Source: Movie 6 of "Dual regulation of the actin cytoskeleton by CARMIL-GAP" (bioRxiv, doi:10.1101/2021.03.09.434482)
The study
CARMIL proteins regulate Capping Protein, which caps actin filament ends. CARMIL-GAP also carries a GAP domain for Rho-related GTPases. The authors knock out its gene in Dictyostelium amoebae and test actin-dependent behaviours, including cell movement after starvation.

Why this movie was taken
It is the wild-type (AX3) control for the motility assay; companion movies show two knockout lines, M1 and M2. Cells were starved at high density on black filters for about 5 h to "ripple stage", dispersed by trituration, and allowed to attach at low density on chamber slides. The movement is called random motility; no applied gradient is described. Single panel, grey light-microscopy image without a fluorescent marker. Red lines are path plots joining cell centroids measured every 15 s; the complete paths are already drawn in the first frame. Red numbers appear to be track labels. One image every 15 s for 15 min; printed clock (min:s) 00:00 to 14:45. No scale bar in the frames.

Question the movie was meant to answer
How do individual ripple-stage wild-type cells move over 15 min, and what shape do they have?

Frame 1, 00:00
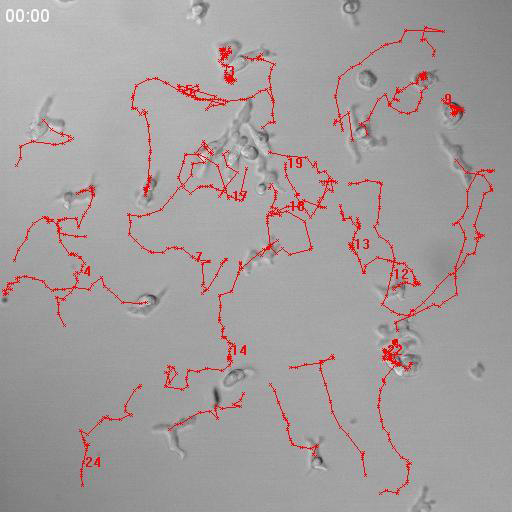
These are Dictyostelium amoebae about 5 h into starvation, when the cells are normally switching from solitary feeding to aggregation. An amoeba crawls by polymerising branched actin into pseudopods at its front, while myosin II contracts the rear and restrains lateral protrusions. Rac-family GTPases help decide where actin assembles, and Capping Protein limits how long filaments grow. CARMIL-GAP can act on both, so these wild-type cells set the baseline of shape and path for the knockouts. By this stage cells usually make and sense cAMP and carry developmental adhesion proteins; dispersal removes the crowd but should leave that machinery in place.

The population is already attached and mostly polarised, but unevenly so. Many cells are elongated, and several extend two or three arms, as expected when pseudopods compete before one wins. A few are rounded, perhaps still recovering from trituration or less developed. Near the centre, several cells touch in a branching cluster, through incomplete dispersal or renewed adhesion; one frame cannot say which.

The overlaid paths summarise the coming 15 min: some cells will travel far along curved routes with sharp turns, while others, such as 9, will barely leave their spot. No shared direction stands out, consistent with no imposed gradient.

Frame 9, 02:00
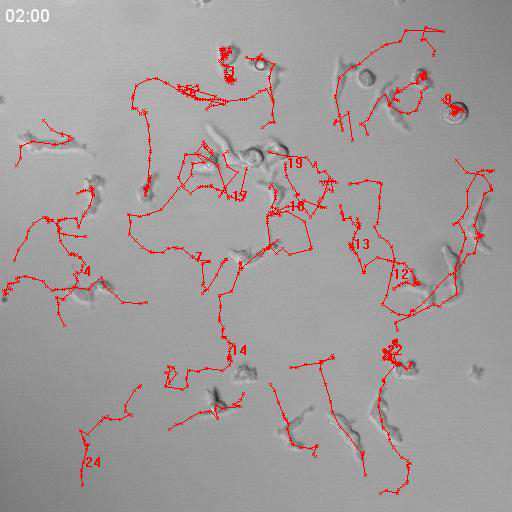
The polarised amoebae are now travelling, and their contacts prove temporary. The central cluster first compacts, its cells rearranging over one another, then loosens by 02:00 into a few distinguishable cells, one stretched outward. Its members can therefore pull against their adhesions, although this does not reveal whether the cluster began as incomplete dispersal. The group beside 22 also breaks up: one cell heads down its path while another moves up and to the right, leaving a rounder neighbour behind.

Pseudopod competition is being resolved in some cells. The three-armed cell at far left becomes a single long body, probably as branched actin sustains one front while myosin II retracts the rest. The cell beside 3 stretches far sideways, then shortens and turns within 15 s, so polarity remains easily redirected.

Cell 9 stays in place and becomes rounder, and an untracked round neighbour also stays put, so differences in motility persist. Headings remain mixed.

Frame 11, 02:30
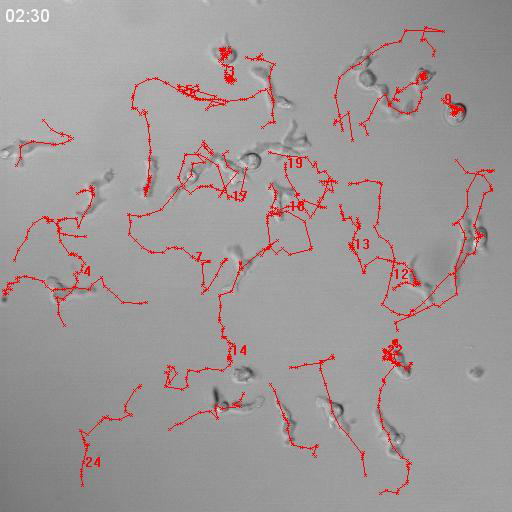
The amoebae are passing through whole cycles of protrusion and retraction. The cell at the lower end of track 5 shows the sequence: compact at 02:00, splayed into several arms at 02:15, then a single slender body reaching up its path at 02:30. The Y-shaped cell near the bottom also drops its side arm and straightens. Arms lost within 15–30 s suggest that actin assembly is quickly switched off in the losing pseudopods while myosin II pulls them in, though neither protein is seen here. The far-left cell moves its bulk forward and draws its long tail in behind.

From the central cluster, one cell heads down toward track 7, while on the other side two leave beside each other: a compact one that splays into several arms and a slender one by 19. The round cell between them stays put. Contacts also form anew: at upper right, a crawling cell meets the untracked round cell at 02:15 and skirts round its edge, and by 02:30 a second touches it from below with a short arm. Dispersed cells can therefore meet again, by chance, adhesion or perhaps local cAMP. Cell 9 remains round and stationary.

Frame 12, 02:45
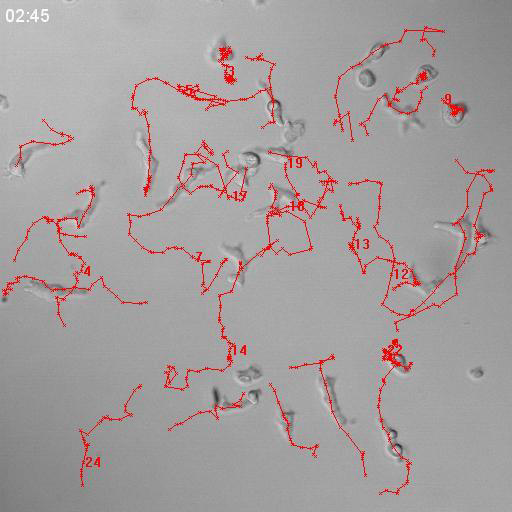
The dispersed amoebae touch and part again within tens of seconds, so contact is not yet holding them together. At upper right, the cell that skirted the untracked round cell has crawled on along its path, and the one below has pulled clear and splayed into several arms; the round cell has not moved. Beside the central cluster, the slender cell by 19 lies separate from the many-armed one, which has drawn in its arms to become broad and lobed. The lobed cell now meets a neighbour coming down from above, whose body has bunched forward behind a narrow front, leaving a thin tail.

New protrusions form just as quickly. One of the paired cells at far right throws a long arm sideways, probably driven by a burst of branched actin, while the cell by 18 extends a thin process. The cells on track 5 and left of 4 lengthen into single axes. Cell 9 stays put.

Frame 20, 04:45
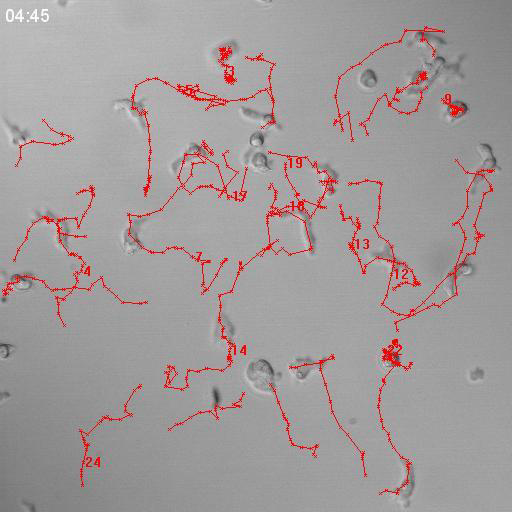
The amoebae turn mainly by splitting the front and choosing between branches, and some contacts now begin to hold. The cell heading toward track 7 runs in one line, bends at the corner of its path by 04:00, forks at 04:30, then commits to the downward branch by 04:45. The cells on track 14 and the one below 22 fork and then resume a single axis. Branched actin probably sustains the winning pseudopod while myosin II retracts the loser. In other recordings of 5 h-starved cells, splitting of an existing pseudopod was also the usual way a new front formed [PMC2668753].

At the bottom, the pair of cells and a third that crawls up to them meet by 03:30 and by 04:00 form one compact, rounded mass, still intact at 04:45. That qualifies my 02:45 remark that contact was not holding cells together. Developmental adhesion, perhaps with local cAMP attraction, could explain it; cells piling up or engulfment cannot be excluded.

Other contacts still break: the far-right pair separates in opposite directions. The round central cell is joined by a second round cell at 04:30. Cell 9 loses its round outline from 03:00 and pushes out short arms until about 04:30, yet goes nowhere, so its lack of travel is not a lack of protrusion.

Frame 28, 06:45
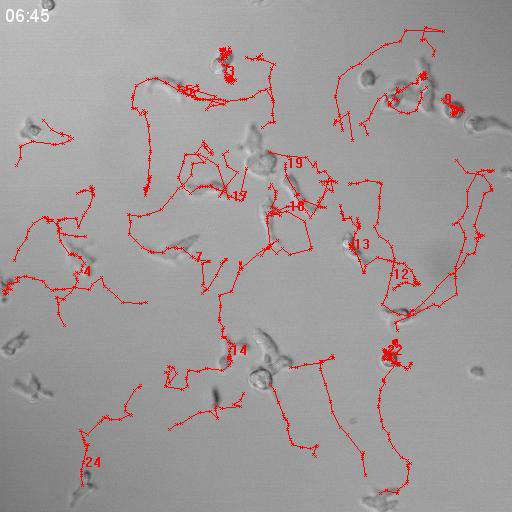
Persistence and turning now alternate in the polarised amoebae. The cell by 18 crawls down one side of its loop, bends sideways at the corner, turns back along the bottom and is climbing the opposite side by 06:30, still slender. The cell on track 5 compacts and splays at its corner before lengthening along the new heading by 06:30. These turns probably involve a new actin-rich pseudopod taking over while myosin II withdraws the old front. The cell right of 19 stretches downward, then redirects up-left.

Some contacts last longer. At the centre, a cell from above joins the two round ones by 05:45, and the group stays together through 06:45, consistent with developmental adhesion. At the bottom, another cell reaches the compact mass by 05:15, then throws its front upward from 05:45 and becomes a long body whose rear still touches it. The mass meanwhile shrinks as a smaller body appears at its side, so a member may be re-emerging; this favours piling up over complete engulfment, although identities cannot be followed through the overlap.

At upper right a second group assembles: a lobed cell brushes past 9 and joins others crawling in from above, so that by 06:15–06:45 several touch in a cluster beside 9. Cell 9, round again, neither follows nor polarises.

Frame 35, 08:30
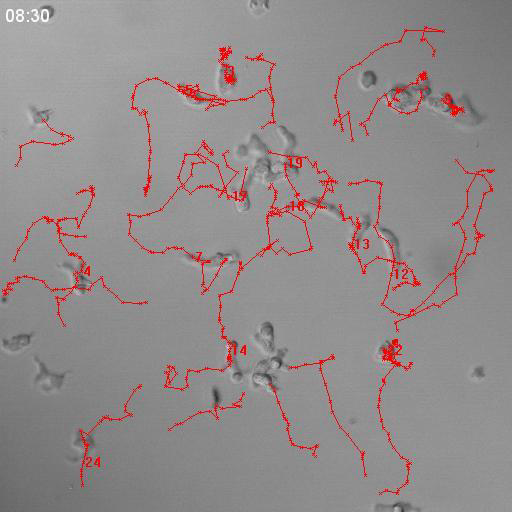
Encounters are now building multicellular groups while free amoebae keep turning. At the centre, the slender cell right of 19 moves up into the group by about 07:45, and cell 17 runs past its corner, compacts at 08:15, then extends a long body back to the group by 08:30. Developmental adhesion could hold such arrivals and local cAMP could attract them, but neither is measured and chance meetings remain possible. The bottom group throws out several fingers around 08:00 and by 08:30 resolves into several compact bodies that stay close together, so its members remain separate, active cells.

At upper right, the cell beyond 9 crawls in and touches it at 07:00. By 07:15 cell 9 has shifted its body toward the neighbouring group, its first clear step, and by 08:00 group, 9 and newcomer form a continuous chain. The timing suggests that contact or a local signal stirred 9, but one case cannot show it, and the boundaries between chained cells are hard to see.

Free cells show the same pseudopod switching: the cell below 12 bunches at its corner at 07:15, then lengthens upward, while 7 starts downward and swings right. The cell by 18 broadens, then leaves rightward as a slender body. Cell 3, until now round, elongates and shifts about one body length, so rounding can be temporary.

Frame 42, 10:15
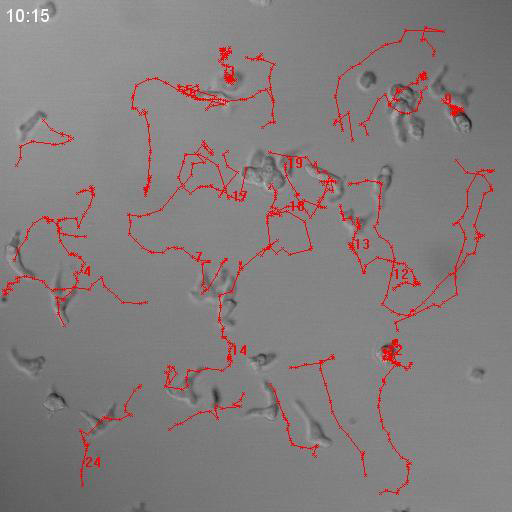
The bottom group breaks up between 08:45 and 09:15, showing that ripple-stage contacts can hold for minutes and still be released. Its members spread outward as separate amoebae, one running down and to the right as a long body, one toward lower left, one up and to the left, and one staying briefly compact before re-extending. This makes piling up of intact cells the better reading than engulfment. Pseudopod traction probably overcomes adhesion here, and opposed headings argue against one strong local attractant source.

The central group instead persists and compacts after 17 joins. The slender cell by 18 meets the cell near 13, then reverses and stretches back toward the group. Cell 12 climbs its path as a single axis. Cell 7 drives a long front downward by 09:00, shortens, then splays as a cell from the bottom group arrives.

At upper right, two bodies protrude from the round group, and the chain around 9 opens. The newcomer from its outer side spreads and stretches across above 9, while the compact, elongated body at the end of track 9, most likely 9 itself, has swung back about one body length since 08:45. It can reposition, then, but does not set off on a run. Cell 3 rounds up again, while 22 stays parked.

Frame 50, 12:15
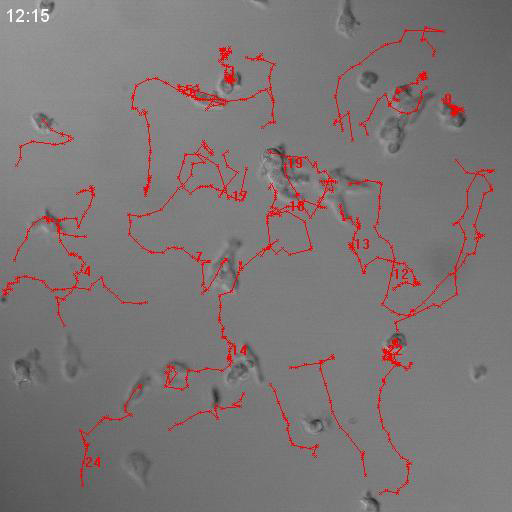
The central amoebae are now converging into a short chain, the most stream-like behaviour so far. Cell 12 turns at its corner by 10:30 and runs sideways toward the slender cell by 18, which rounds up briefly, then stretches between 12 and the group by 11:15. Cell 13 lengthens toward the same spot, and by 12:00 the three meet in a branched junction while the group extends toward them. In aggregating Dictyostelium, cAMP relay draws cells into such chains and adhesion holds them; both probably contribute here, though neither is measured, and cells elsewhere still keep mixed headings.

Cell 7 and its visitor become one compact mass by 10:30, which then extends upward without separating. At upper right, the two protruding bodies spread into broad lobes and shift away from the round group, with thin strands still reaching back to it, and then draw in. The cell that had crawled in from beyond 9 completes its passage: it contracts above 9, joins the round group by 11:15 and slowly withdraws its trailing arm. Cell 9 is left alone as a compact body beside its track, so neighbours recruit past it without carrying it along.

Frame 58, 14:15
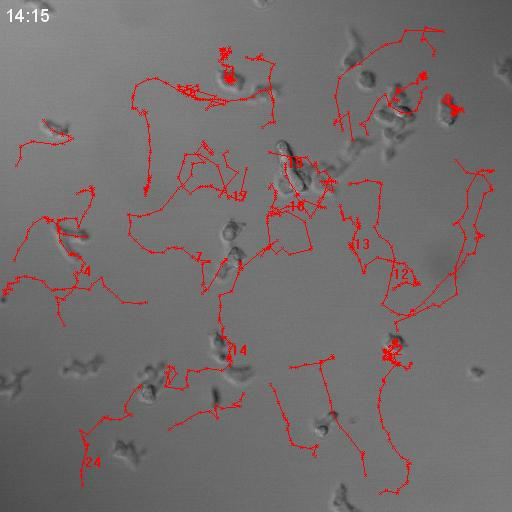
The aggregation-like behaviour now spreads. Amoebae beside the upper-right group splay out fingers by 13:00 and by 13:15 stretch into a line reaching the central chain, briefly linking the two groups through 13:30. The line then thins into separate bodies, one still between the groups at 14:15, while the central chain draws in. The centre becomes a tight cluster, with one long cell apparently lying across rounder neighbours. cAMP relay could recruit such a line and adhesion join it, as in natural streams, but individual identities are lost in the overlaps and chance contact remains possible.

Elsewhere contacts still reverse: the mass at 7 resolves into two bodies by 14:15, so it too was probably a pile-up of intact cells. Near 14, the pair separates, and several cells gather to its left.

Free cells keep exploring. The cell below 3 runs along its path and splays at the corner, the one above 4 forks into two arms, and those at lower left become many-lobed, probably as several actin-rich pseudopods compete. Cells 9 and 22 hardly move.

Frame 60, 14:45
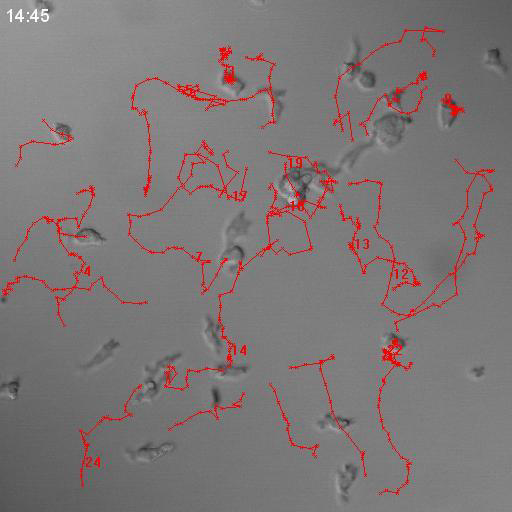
The amoebae end the movie drawing into tighter, reconnected groups, while free cells settle pseudopod competition. At the centre, the long cell lying across its neighbours shortens and the cluster becomes one rounded, lumpy mass by 14:45. At upper right, separate bodies gather into a broad, compact mass by 14:30, and a slender cell spans the gap so that the two groups are linked again. Adhesion and cAMP relay would explain this, as in early streams, but neither is measured.

Free cells go from branched to single-axis within 30 s: the forked cell above 4 compacts, then lengthens, and the many-lobed cells at lower left and by 24 become slender. Probably myosin II retracts losing arms while actin sustains one front. The two bodies at 7 touch again, and the upper one spreads into a thin fan.

Cells 9 and 22 still barely move. The wild-type baseline is therefore elongated, readily repolarising cells of uneven motility, whose later paths are partly shaped by contacts rather than purely random.

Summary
A starved Dictyostelium amoeba crawls by assembling branched actin into pseudopods, while myosin II contracts its rear and restrains side protrusions. Developing cells also make and sense cAMP and carry adhesion proteins. None of these molecules is visible here, so their roles come from other work.

At 00:00 most amoebae are already polarised, some with competing arms. Through 04:45 they extend, fork, drop arms within 15–30 s and take new headings, while early contacts mostly separate. A few cells, such as 9 and 22, stay within about one body length of one spot although they change shape; 3 alternates between round and elongated. The bottom cells gather from about 03:30 and are dispersed by 09:15, showing that prolonged contact is reversible. An upper-right group assembles beside 9 by 06:15–06:45 and gains another cell by 11:15. The central group recruits neighbours, forms a branched chain by 12:00–12:15, links briefly with the upper-right group around 13:15–13:30 and compacts by 14:45, linked to it again. Adhesion and cAMP relay probably contribute, but chance meetings also remain possible. Free cells keep crawling to the end.

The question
Partly answered. Free wild-type amoebae are typically slender with one main axis, up to about three round-cell diameters long, becoming compact or many-armed when they turn (02:00–02:30, 04:00–04:45, 14:15–14:45). They alternate fairly straight runs with sharp turns, without a shared heading; the loop by 18 up to 06:30 and the corner on track 5 show this well. Motility is uneven: 9 and 22 barely travel, while the cell below 22 covers four to five round-cell diameters in the first 4 min.

Shape and path style are clear. Speed cannot be given in micrometres without a scale bar, and overlapping cells obscure identities within the groups. Late contacts mean the paths are not purely independent. The companion knockout movies look very different: most M1 and M2 cells are rounded, and only a handful of paths in each extend beyond about two round-cell diameters. With one movie per line this shows the direction of the difference, not its size.

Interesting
1. Contacts have different fates: the bottom group separates by 09:15, while the central group persists. Traction may overcome adhesion unless local signalling keeps cells converging. Confidence is high for the fates, low for the cause. Test with a cAMP reporter, adhesion mutants and caffeine, which has been used to inhibit cAMP signalling when recording 5 h-starved cells [PMC2668753].

2. Poorly motile cells coexist with fast ones. The round untracked cell at upper right stays put when one neighbour skirts its edge and another touches it at 02:15–02:30. Cell 9 pushes out short arms (03:00–04:30) without travelling, and shifts only about a body length after a neighbour touches it at 07:00, so it is not simply inert. This could reflect developmental timing, cell-cycle stage, damage or weak polarity. Confidence is high for heterogeneity, low for the cause. Test with developmental and cell-cycle reporters plus a viability dye, then expose parked cells to cAMP.

3. Many turns pass through a compact or splayed shape before a single axis returns, as on track 5. Polarity may partly reset instead of the front simply steering. Confidence is moderate, since 15 s sampling misses steps. Test with faster imaging of F-actin, active Rac and myosin II, comparing isolated wild-type and knockout cells.

